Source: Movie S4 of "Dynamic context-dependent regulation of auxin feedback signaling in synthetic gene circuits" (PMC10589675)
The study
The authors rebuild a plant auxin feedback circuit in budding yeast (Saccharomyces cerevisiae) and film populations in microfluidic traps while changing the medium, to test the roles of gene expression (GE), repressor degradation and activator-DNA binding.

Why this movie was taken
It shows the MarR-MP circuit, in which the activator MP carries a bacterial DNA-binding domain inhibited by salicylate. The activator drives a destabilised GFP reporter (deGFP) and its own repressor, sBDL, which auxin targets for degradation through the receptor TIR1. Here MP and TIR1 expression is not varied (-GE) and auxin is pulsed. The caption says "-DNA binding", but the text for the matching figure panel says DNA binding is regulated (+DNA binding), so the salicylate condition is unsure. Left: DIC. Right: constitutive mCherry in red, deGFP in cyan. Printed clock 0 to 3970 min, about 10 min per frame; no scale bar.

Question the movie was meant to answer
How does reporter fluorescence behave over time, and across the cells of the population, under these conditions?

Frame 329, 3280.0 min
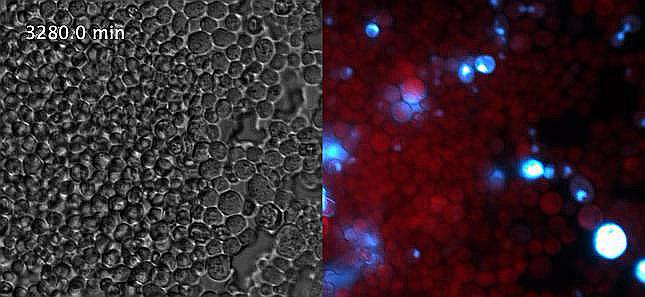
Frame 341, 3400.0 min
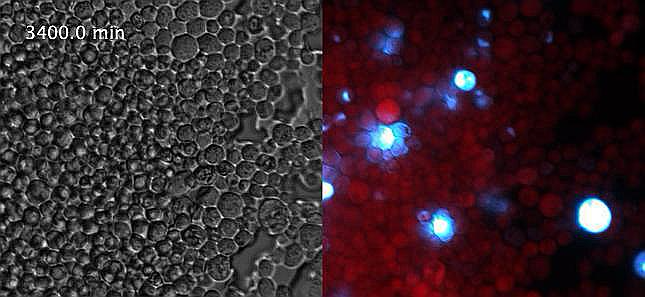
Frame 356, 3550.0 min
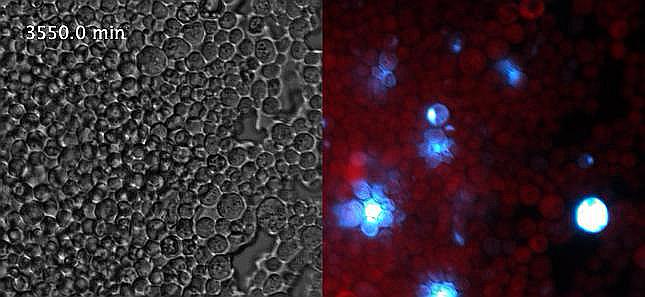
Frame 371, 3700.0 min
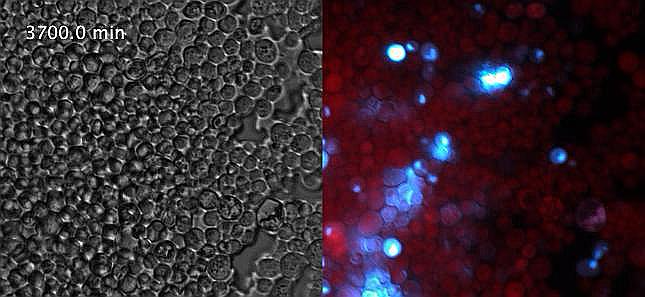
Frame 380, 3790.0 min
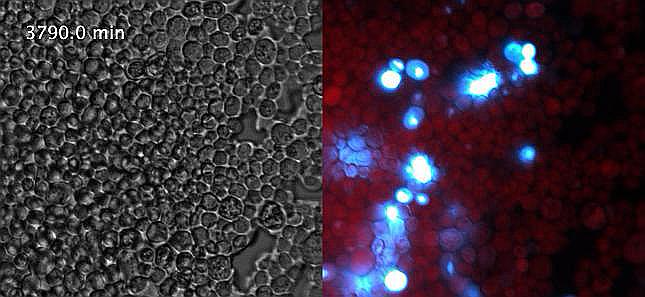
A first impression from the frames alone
Two-step death: deGFP collapses within one frame while mCherry stays. Frames: one giant collapses between 3190 and 3200 min and its neighbour between 3640 and 3650 min. In both, DIC contents turn coarse, deGFP falls from saturation, the remainder halves in about 30 min, and an mCherry body persists. The repeat makes a chance artefact less likely. Simple leakage should lose both proteins. Inference: cytosolic acidification after vacuole or membrane failure quenches GFP but spares mCherry, or proteolysis of deGFP continues after synthesis stops. Either way, deGFP loss is not always promoter shutoff.

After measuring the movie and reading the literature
Two giant yeast collapse; green fades, red stays
In one movie, two of the three very bright giant yeast cells seen to fail abruptly changed texture and lost most of their green reporter signal, after which the rest of the green halved every 20-30 minutes while the red signal stayed about level; the third giant did the reverse, and the cause was not measured.

The key test comes first because it cannot be done. Whether mCherry survived the green collapse is unreadable in both giants: the display saturates the red channel before the event. What can be seen is what follows.

Three very bright giants fail in this movie. Two behave as the first reader wrote. In the upper one the contents turn coarse in DIC at 3200 min, in its neighbour at 3650 min, and green falls from saturation with the DIC change, over about two frames in the first and one in the second. The halo of the second cell fell roughly 4- to 11-fold in ten minutes, although it had already dimmed about 14% in the preceding 70 min. The remainder decayed exponentially, half-life 26-30 and 20-25 min, while red changed little: 62 to 56 in one cell, 54 to 59 in the other, the latter then sinking to 44.

The third giant contradicts a general rule. Its red was already at background while its green was bright; green faded with a half-life near 55 min and no red body remained. So the pattern holds in 2 of 3 giants, and in 0 of 4 other movies, where the search was weak.

Because red could not be read before collapse, I looked for the same DIC change in cells without green. Two clear cases show no abrupt large red loss, but both show some decline, of up to about 20%, and one may have lost about half over the next hours. They make complete leakage less likely, not excluded.

Death is inferred from the DIC change. The mechanism is untested. Acid quenching of EGFP with mCherry spared, then proteolysis, fits known properties: mCherry resists acid and lysosomal conditions, and the group's earlier dEGFP is a ubiquitin-G76V fusion. Partial leakage and red autofluorescence remain open. Promoter shut-off alone does not explain a several-fold fall in ten minutes when the rest halves in 20-30 min, but normal deGFP turnover could explain the slow phase.

The source paper does not describe or plot these deaths (text and SI; Figs. 1 and 2). Its SI removes dead cells through dEGFP/(dEGFP+mCherry); whether such giants affect its traces was not tested. The nearest opened paper shows acidification and protein-tight corpses in dying plant cells with proper sensors. What remains new is a description of two yeast cells.

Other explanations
1. Partial or full leakage of both proteins at the step. For: fast step; pre-collapse red clipped; comparators lose some red. Against: red is flat for 90-100 min afterwards in A and B and does not drop sharply in 2 of 2 comparators. About 25%.

2. Red body is dead-cell autofluorescence. For: dead yeast can autofluoresce (established knowledge). Against: red does not jump in the comparators. Not excluded in A and B; about 15%.

3. Promoter shut-off with normal deGFP turnover. Cannot give a 4- to 11-fold fall in 10 min when the remainder halves in 20-30 min. Under 5% for the step; it could fully explain the slow phase if proteasomes still work. deGFP turnover in living cells was not measured here.

4. Display, focus, drift or splice artefact. Against: the DIC outline is stationary, no near-identical consecutive frames, global green change 7% at frame 366. Under 5%. Clipping hides the true amplitude.

5. One stereotyped death programme in giants. Against: 1 of 3 giants (C) loses red first and fades slowly.

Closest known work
Nearest: PMC7615778 (opened). Dying Arabidopsis root cap cells acidify, vacuoles collapse and the plasma membrane stays impermeable to proteins. Same: acidification and protein retention as an explanation for reporter changes in a corpse. Differs: plant cells, with pH and vacuole reporters. What is left as new: only the descriptive traces of two yeast giants.

PMC3931630 (opened): mCherry resists acid quenching and persists in lysosomes; mammalian, not cell death.

PMC8242030 (opened): same group's dEGFP described as Ub(G76V)-EGFP, and the same dead-cell correction; no death kinetics in the passages read.

PMC6206407 (opened): review, vacuolar permeability rises under stress and Pep4/Prb1 may escape.

PMC6928705 (opened): cytosolic acidification in Candida cell death; measured shift only about 0.3 unit, which speaks against assuming a large pH fall.

PMC4175738 (opened): pH in ageing yeast; no collapse at death in the passages read.

PMC8764389 (opened): editorial citing Eastwood 2012, which was not opened.

PMC6100089 (search abstract only): GFP as a viability assay.

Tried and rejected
Reading mCherry before collapse in A and B: impossible, R is saturated by the display. B measured before it brightened (frames 181-190, R 24-28 in dim pixels) is about 29 h too early to be a baseline. Core amplitude: clipped, so B's halo was used. Green-drop census: mostly displacement, missed A. First DIC-coarsening census: mostly cells moving into view. Ring-matched census: 827 hits, top 24 inspected, two clear static collapses; the other 803 were not inspected, so it is not a count of deaths. Tracking A after frame 331 failed because B took its place; later A values dropped. Tracking C failed after frame 241; replaced by a fixed position. deGFP turnover in living cells: not measured.

